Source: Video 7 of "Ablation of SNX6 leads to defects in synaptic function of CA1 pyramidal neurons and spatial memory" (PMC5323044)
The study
The authors ask what SNX6, an adaptor for the dynein-dynactin motor, does in neurons of the mouse central nervous system. They compare normal and Snx6 knockout neurons and examine how the postsynaptic scaffold protein Homer1b/c is distributed in dendrites.

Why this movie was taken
To look at Homer1c together with an early endosome marker in living cells. A dendrite of a cultured mouse hippocampal neuron is filmed by TIRF microscopy at 37°C, at 11 to 16 days in vitro. The caption does not give the genotype. Three stacked panels show the same field: top, merge; middle, EEA1-YFP (green, early endosomes); bottom, mCherry-Homer1c (red). Yellow in the merge means both signals overlap. White and yellow arrowheads were added by the authors to mark places of interest. Images were acquired at 2 frames/s; the printed clock runs from 0 to 297 s. Scale bar 1 µm.

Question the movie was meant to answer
How are the EEA1 and Homer1c signals arranged relative to each other in the dendrite, and what does each do over time?

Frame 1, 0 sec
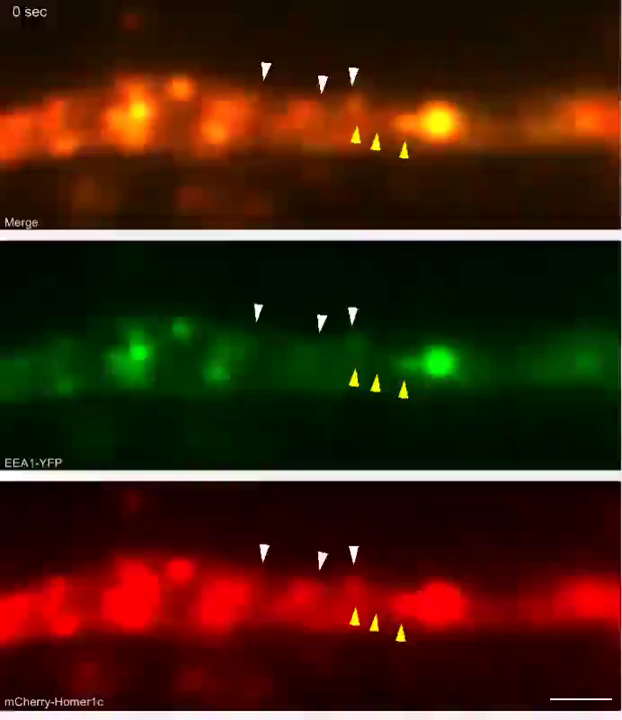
This dendrite carries two partners whose relationship is in question. Homer1c is a scaffold that, in other work, self-assembles through its coiled coil and links group I mGluRs, Shank and IP3 receptors at the postsynaptic density. EEA1 binds PI3P and active Rab5 on early endosomes, where it tethers membranes before fusion, so EEA1-YFP reports sorting compartments that receive internalized cargo. Dendritic microtubules have mixed polarity, so dynein, which SNX6 can engage, could carry cargo either way along the shaft (PMC10035078). The movie asks whether Homer1c sits on early endosomes, travels with them, or moves separately.

At the start, EEA1 is concentrated in a few compartments: a bright one about 0.6 µm across with a short extension toward the yellow arrowheads, and a dimmer group on the other side of the marked stretch. A smaller, fainter compartment sits at the shaft edge directly under the last white arrowhead, and it too carries both markers. Homer1c is enriched at each of these but spreads more widely, filling the shaft between them, including patches with little EEA1. The two pools therefore overlap only partly. Large Homer1c patches may be synaptic clusters, endosome-associated scaffold or both; their true extent is uncertain because the signal is clipped at its brightest, and diffraction-limited overlap cannot separate attachment from close proximity. One frame cannot show motion.

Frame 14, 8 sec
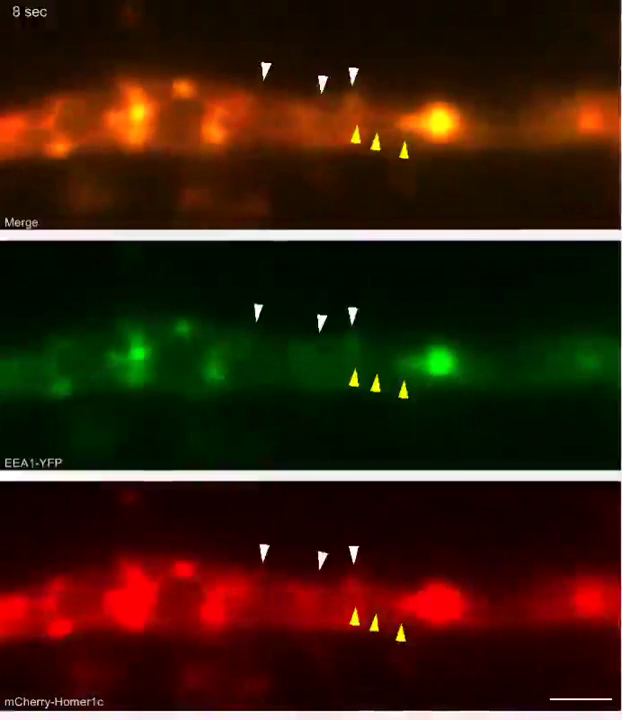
The early endosomes hold their positions through these first seconds, so the dendrite shows retention rather than transport so far. The brightest EEA1 compartment and its short extension stay put, still overlapping Homer1c, and the small compartment under the last white arrowhead remains parked with both markers, moving by no more than about 0.05 µm. Such immobility suggests tethering, or motors that are disengaged or balanced.

Beyond the first white arrowhead, the broad Homer1c patch seems to contract around an EEA1 focus. Most of that contraction is bleaching of a clipped signal: measured against the dimming shaft, the patch covers about the same area at 8 s as at 0 s. The change therefore does not show scaffold leaving the endosome or the shaft. Rounded areas poor in both markers become clearer between the clusters. Cytosolic protein is probably excluded there by a large organelle such as a mitochondrion or swollen vacuole, or the membrane has lifted slightly out of the TIRF field.

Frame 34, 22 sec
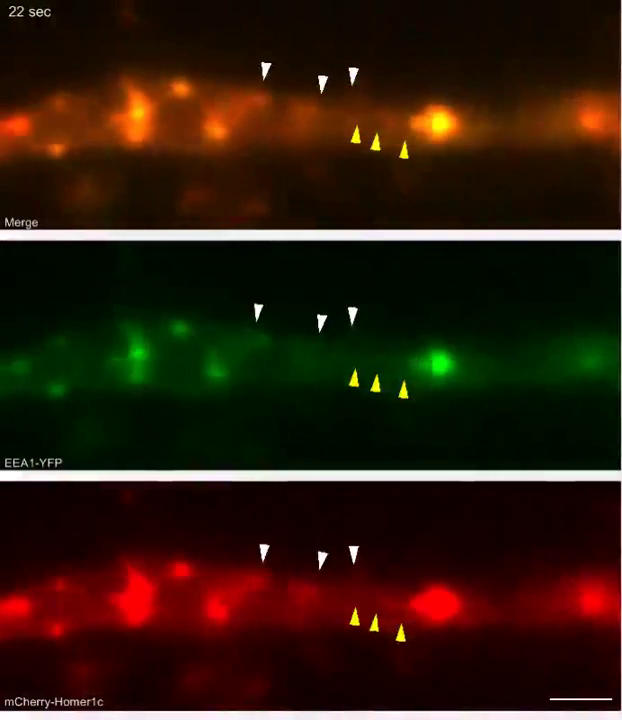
An early endosomal carrier runs along the white arrowheads with Homer1c on board, the first clear transport in this dendrite. The small compartment parked under the last white arrowhead leaves at about 12 s, passes the middle one at 13-15 s and reaches the first at about 16 s. It covers roughly 1.6 µm in about 4 s, away from the brightest endosome. EEA1 and Homer1c leave the starting site together and appear together at the stopping site, so scaffold and endosomal membrane travel as a unit. A speed near 0.4 µm/s fits a microtubule motor; purified dynein-dynactin pulls vesicles at a similar median speed in vitro (PMC10662051), but kinesins also fit and the microtubule polarity here is unknown. During the fast part the carrier is faint against the shaft, so its middle positions are less certain than its ends.

The carrier settles back by about 0.15 µm and then pauses under the first white arrowhead through 22 s, carrying both markers. Such a stop suggests motor release or local tethering.

The brightest endosome stays in place, while its extension toward the yellow arrowheads shortens by 0.1-0.2 µm in both markers, as a shared membrane tubule would.

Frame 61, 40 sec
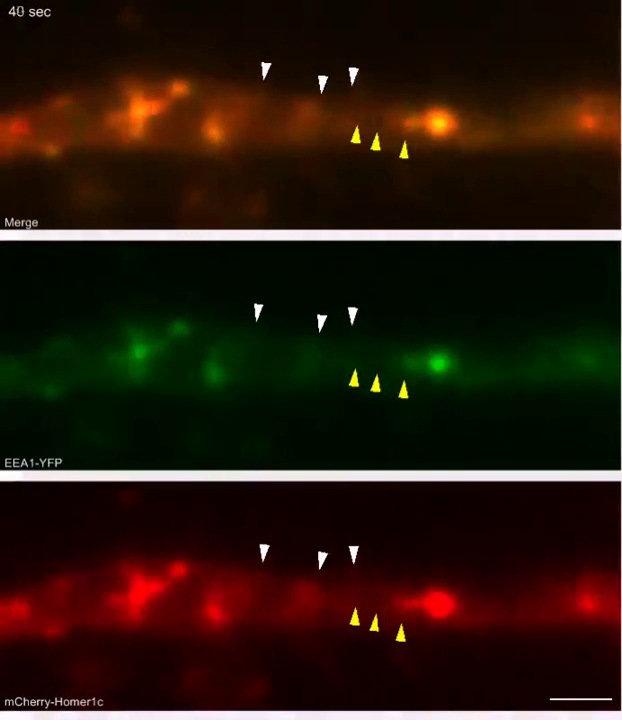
The paused carrier moves on in the same direction, still holding EEA1 and Homer1c together. At about 24-25 s it leaves the first white arrowhead and covers a further 0.3-0.5 µm toward the compact endosome beyond it, then spreads and fades near that endosome by about 27 s. Delivery to or docking beside the endosome would fit, as would a dive out of the evanescent field; fusion cannot be resolved.

Two other early endosomal compartments on that side become linked. From about 28-30 s a slanting bridge joins the large cluster to the small focus at the shaft edge, about 0.8 µm away. Both markers strengthen along it together, while both compartments stay roughly in place. A membrane tubule or an early step of tethering would fit, since EEA1 tethers endosomes elsewhere, but simple closeness remains possible.

The brightest endosome, whose extension had shortened, puts out a process toward the yellow arrowheads again from about 30 s, reaching some 0.7 µm from its centre within several seconds. EEA1 and Homer1c stand out equally along it relative to the shaft, so early endosomal membrane and scaffold extend together. Slow growth probably reflects motor-pulled tubulation rather than a free vesicle run.

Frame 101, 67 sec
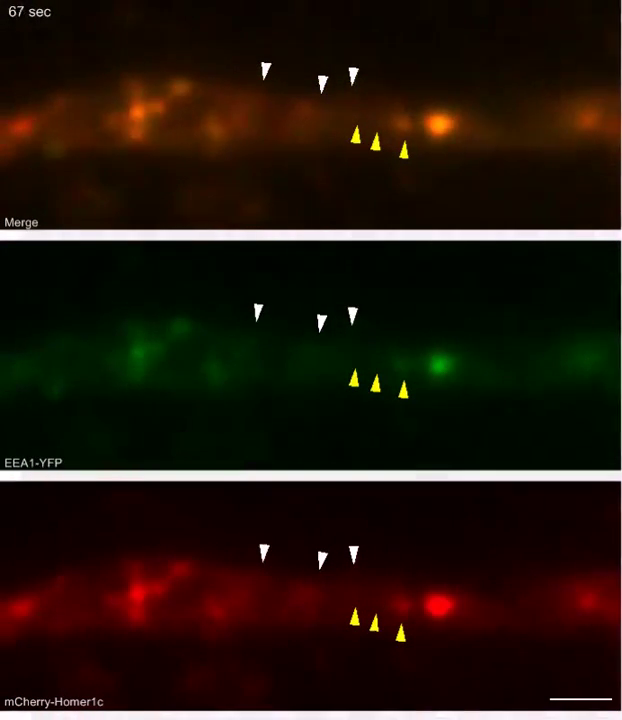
The brightest endosome separates its process into a distinct compartment carrying both EEA1 and Homer1c. The process facing the yellow arrowheads persists for about half a minute; by 60 s its end has become a separate peak about 0.6 µm from the parent, and by 67 s a dim gap lies between them. EEA1 stands out on the spot nearly as well as Homer1c does, relative to the shaft, so early endosomal membrane is included rather than left behind. Scission of a motor-pulled tubule would fit, as would a bead on a tubule too thin to see. The parent stays put and the spot has not yet moved away, so this is separation rather than transport.

On the white-arrowhead side, the link between the two compartments lasts throughout, making a passing encounter less likely, although it looks thinner and more beaded by 67 s. The compact endosome nearest the first white arrowhead loses contrast in both markers from about 62 s but remains visible at the same place. Bleaching explains the general dimming; this larger local drop suggests a small retreat in the evanescent field or partial dispersal.

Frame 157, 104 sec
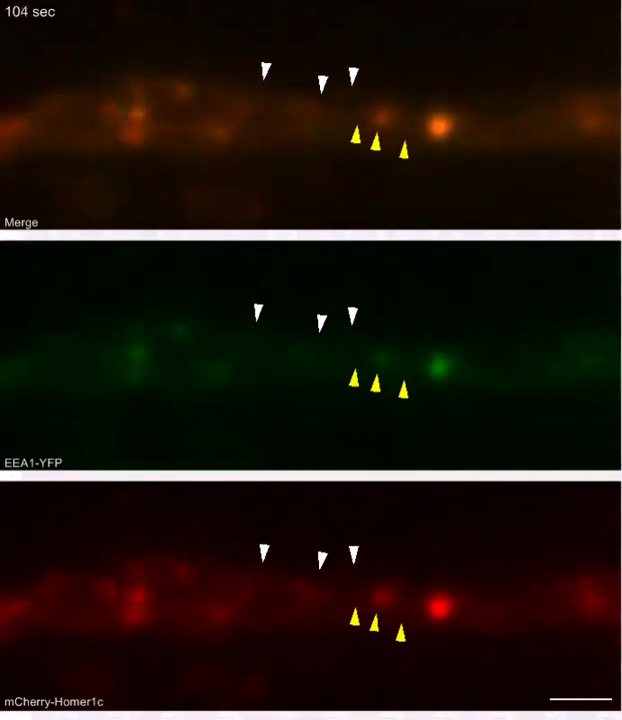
The small compartment beside the brightest endosome now moves with both proteins, in steps rather than the fast run seen along the white arrowheads. It creeps from about 0.6 to 0.7 µm from its parent by 90 s, then steps roughly 0.25 µm toward the middle yellow arrowhead, mostly between 93 and 99 s, and sits about 0.95 µm away by 104 s. EEA1 and Homer1c stay within about 0.02 µm of each other throughout, so Homer1c is carried with the endosomal membrane. A pause followed by a short step fits brief motor engagement against a tether, and a thin tubule might still connect it to the stationary parent.

On the white-arrowhead side, the link is pulled into the larger cluster in both markers at about 100-102 s, leaving the edge focus behind. By 104 s a Homer1c spot emerges from the far side of that cluster, heading away from the arrowheads, with no matching compact EEA1 spot. Its timing suggests that part of the link's scaffold passed across the cluster, though this is a guess. It shows that not all mobile Homer1c visibly carries EEA1.

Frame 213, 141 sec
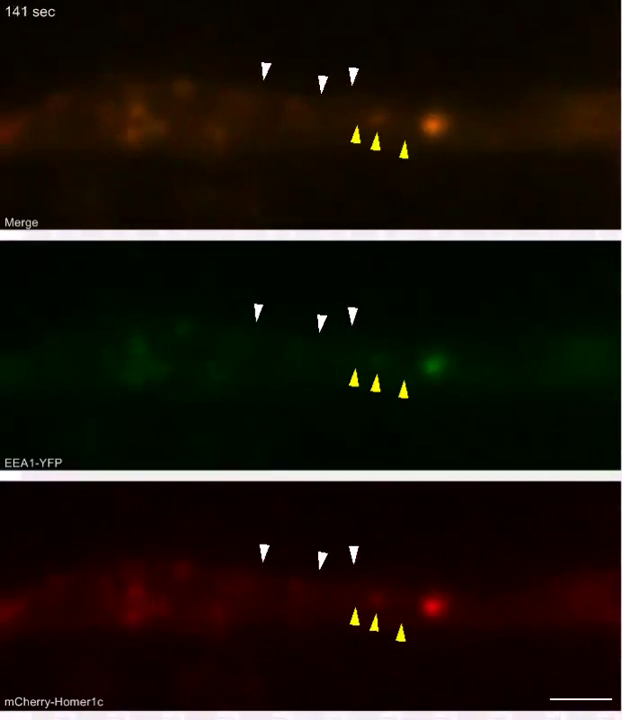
The Homer1c spot that left the larger cluster keeps moving briefly, without a matching EEA1 spot. It travels about 0.4 µm in 2-3 s away from the arrowheads and is lost by about 107 s. EEA1 nearby remains a broad, stationary haze on the cluster's flank. Homer1c can therefore move without detectable early endosomal marker, perhaps on another carrier or on membrane with too little EEA1 to see.

The compartment released by the brightest endosome has stalled near the middle yellow arrowhead. Its two markers stay coincident and both lose contrast from about 130 s, EEA1 somewhat more, yet both remain detectable at 141 s. Movement deeper into the dendrite would explain the joint loss; bleaching adds to it. Some loss of EEA1 as the membrane matures is possible.

The brightest endosome holds still until about 123 s, then creeps roughly 0.1 µm toward the arrowheads with both signals together. The stalled compartment does not shift with it, so this is local movement rather than drift, as expected for a scaffold attached to a loosely tethered endosome.

The link does not re-form. The larger cluster spreads into weaker foci and extends a lobe toward the white arrowheads, with the two markers still partly overlapping.

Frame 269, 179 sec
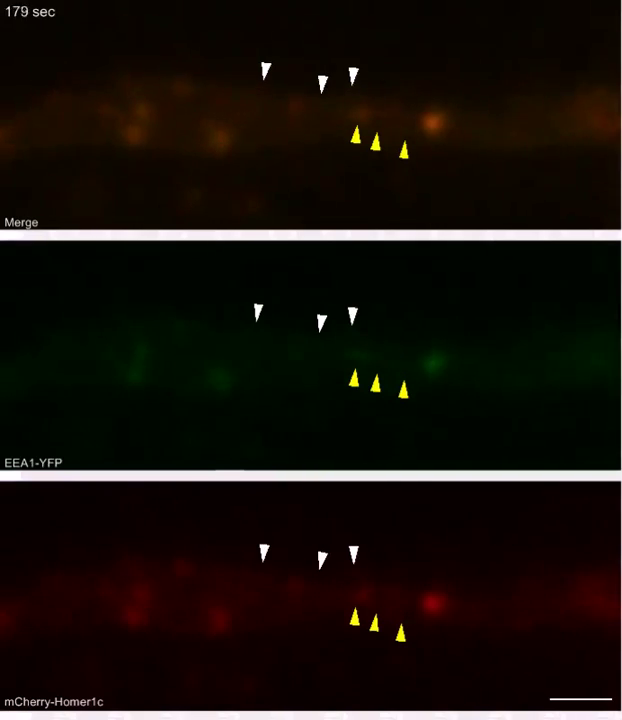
The stalled compartment near the yellow arrowheads moves again, with EEA1 and Homer1c together. It holds about 0.9 µm from its parent until about 170 s, then shifts to about 1.2 µm by 179 s, near the farthest yellow arrowhead. Both markers can be followed throughout, so this is the same compartment after a pause of more than a minute, and both sharpen slightly as it moves. Intermittent motor engagement fits; the parent does not follow.

The compact endosome between the larger cluster and the first white arrowhead regains contrast in both markers from about 150 s, is distinct by 160-166 s and stays put. It never disappeared: a weak shared focus persisted there while it was dim. It now sits about 0.1 µm closer to the opposite shaft edge and brightens while the shaft dims, so bleaching cannot explain it. An endosome shifting back toward the evanescent field with its scaffold fits best, though local gathering of smaller vesicles is possible.

The brightest endosome stays anchored, dimming in both markers somewhat faster than the shaft.

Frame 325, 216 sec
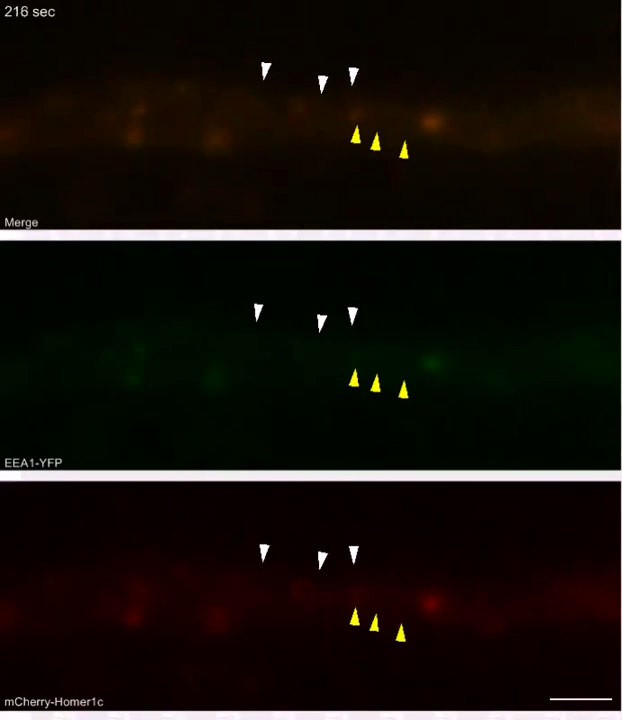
The early endosomes mostly stay anchored and keep Homer1c with them, so retention dominates this stretch. The brightest endosome holds its position with both markers coincident, and the two-part cluster beyond the white arrowheads also persists. Both signals fall gradually almost everywhere, which fits bleaching better than release of scaffold or EEA1 from the membranes.

The compact endosome near the first white arrowhead blurs in both markers around 195-205 s, then regains contrast by 216 s in nearly the same place. A tethered endosome flexing or shifting in depth would fit, since both markers change together.

The mobile compartment completes its step near the farthest yellow arrowhead, ending about 1.25 µm from its parent by 185-190 s, and then stalls. EEA1 remains detectable on it, coincident with Homer1c, so scaffold and endosomal membrane are still together almost two minutes after its first step. A stationary Homer1c spot near the middle white arrowhead, by contrast, has no distinct EEA1 focus. It could be scaffold without early endosomal membrane, or its EEA1 may be below detection.

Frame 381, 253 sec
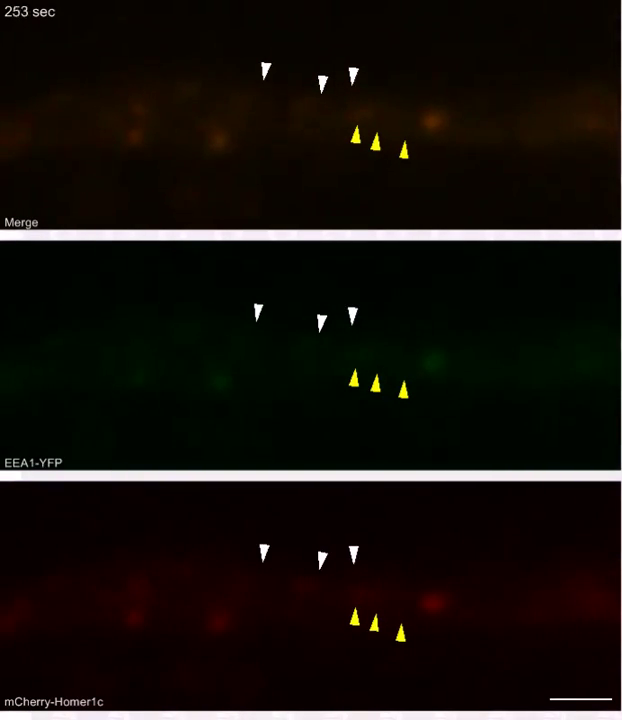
The mobile compartment reverses, stepping back toward its parent with both markers. Between about 228 and 240 s it moves some 0.1-0.15 µm, from nearly 1.3 to about 1.15 µm from the brightest endosome, and then holds. The parent stays fixed, so this is real movement of the small compartment. Recoil of a tether or residual tubule would fit, as would a switch between opposing motors; vesicles carrying only dynein and a kinesin pause and reverse in vitro without other regulators (PMC10662051). Its EEA1 is weak but still coincides with Homer1c.

The Homer1c spot near the middle white arrowhead, which lacks a distinct EEA1 focus, also creeps about 0.15 µm toward the mobile compartment, so scaffold without visible early endosomal marker is not fixed either.

The larger endosomes hold. The compact one near the first white arrowhead sharpens again in both markers by about 240-253 s, within roughly 0.1 µm of its earlier position, which supports a tethered endosome shifting in depth with its scaffold attached. In the neighbouring two-part cluster one Homer1c focus persists, with a weaker EEA1 signal beside it.

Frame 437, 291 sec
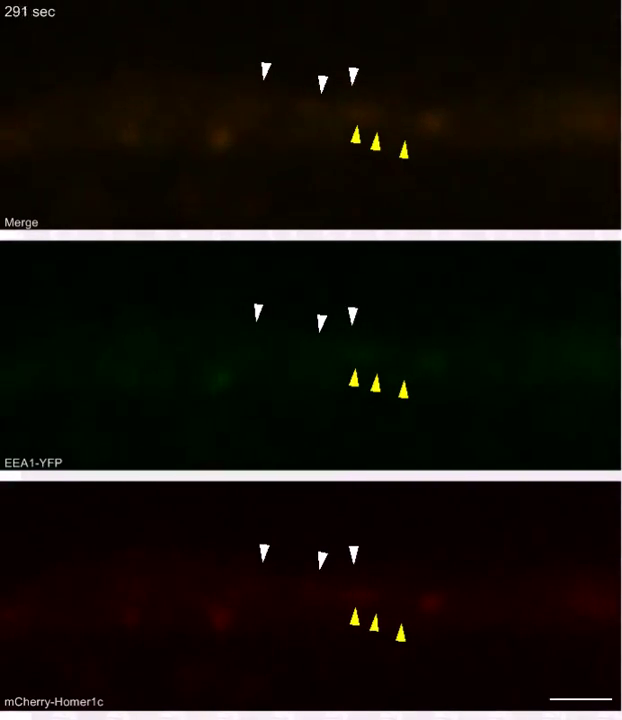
The formerly brightest endosome loses EEA1 contrast faster than its neighbour, while both stay anchored. Relative to the shaft, its EEA1 more than halves between about 262 and 291 s, whereas its Homer1c falls by about a third and stays in the same place; a weak EEA1 focus is still present. The compact endosome on the white-arrowhead side keeps EEA1 coincident with Homer1c, wavers by about 0.1 µm near 278 s and recovers, and is now the clearer of the two. Uniform bleaching would not reverse their order. A small retreat from the evanescent field would dim both markers and probably contributes; the larger EEA1 drop leaves room for EEA1 release as Rab5 or PI3P declines, but the signal is too weak to show it.

The mobile compartment stays about 1.2 µm from its parent, near the farthest yellow arrowhead, without net travel. EEA1 persists there within about 0.1 µm of Homer1c, so the pairing outlasts its steps. Most shared compartments remain anchored, and this one has moved only intermittently since leaving its parent. The motor responsible cannot be identified here.

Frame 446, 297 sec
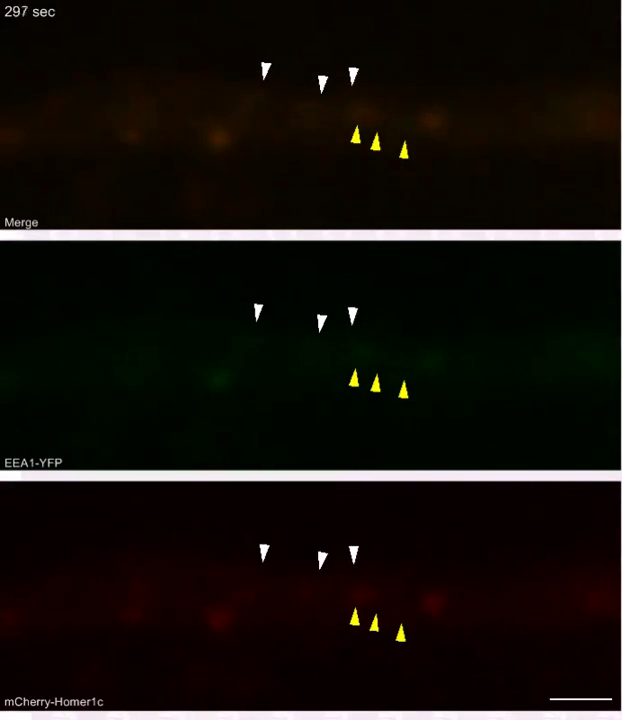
The dendrite ends the movie with its larger early endosomes still anchored and still carrying Homer1c; nothing moves or rearranges over these last six seconds beyond flicker. The compact endosome on the white-arrowhead side keeps its EEA1 focus on Homer1c. The formerly brightest endosome keeps its Homer1c spot, with weak EEA1 at the same place. The mobile compartment near the farthest yellow arrowhead also keeps both markers and makes no net movement.

Persistent overlap over about five minutes, together with a fast run and later steps in which both markers moved as one, favours a stable association of some Homer1c with early endosomes. Most are probably held by tethers and moved only when motors engage. Some Homer1c also moved without a visible EEA1 partner, so early endosomes are not its only carrier on this evidence. The movie does not show direct binding, and without the genotype or a motor perturbation it cannot show whether SNX6-dynein drove the movements.

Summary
This dendrite holds most early endosomes at fairly fixed sites, with Homer1c concentrated on or very close to them, while more Homer1c fills the shaft. In other work, EEA1 is recruited by PI3P and Rab5 to tether endosomes, and Homer1c is a self-assembling scaffold. At 0 s the markers coincide at the brightest endosome, at clusters beyond the white arrowheads and at a small compartment under the last white arrowhead. That small compartment runs about 1.6 µm at 12-16 s with both markers, pauses under the first white arrowhead, then moves on at 24-25 s and fades near a compact endosome. Two other compartments are linked from about 28 s until 100-102 s. The brightest endosome extends a process from about 30 s, which yields a separate compartment by 60-67 s. This steps to 0.95 µm from its parent by 104 s and about 1.25 µm by 190 s, then back to about 1.15 µm by 240 s, always with both markers. A Homer1c spot without a matching EEA1 spot leaves the larger cluster at 103-107 s. The larger endosomes stay near their original sites to 297 s, probably tethered, as bleaching dims both markers.

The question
Homer1c and EEA1 overlap at most distinct endosomes from 0 to 297 s, but some Homer1c lies where EEA1 is scarce. Most shared compartments remain in place. Two move with both markers: a fast carrier along the white arrowheads at about 0.4 µm/s, and a compartment released by the brightest endosome, which moves in short steps past the yellow arrowheads. Both head away from the brightest endosome, apart from brief backward shifts. Some Homer1c also moves without visible EEA1. Diffraction-limited overlap cannot prove binding, and without the genotype or a perturbation, the movie cannot assign the motion to SNX6-dynein.

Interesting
1. The two carriers behave differently: one runs in seconds, the other makes two steps of about 0.25-0.3 µm over a minute apart and then reverses slightly. A tether or persisting tubule on the second could explain this. Confidence is high for the movements, low for the cause. Test with a membrane dye, microtubule-polarity imaging and acute dynein or kinesin inhibition.

2. Two compartments stay linked for over a minute; the link then collapses into the larger one, and a Homer1c spot leaves that cluster's far side within about 2 s. The spot may be scaffold from the link, or a separate carrier passing through. I am fairly sure of both events, unsure that they are connected. Test with photoactivated Homer1c, super-resolution imaging and an additional endosome marker.

3. The compact endosome near the first white arrowhead dims from about 62 s and sharpens from about 150 s in both markers without leaving its site. It could be tethered at a fixed docking site and shift in depth. Confidence is high that it persists, moderate for the cause. Test with alternating TIRF and volumetric imaging alongside actin and postsynaptic markers.

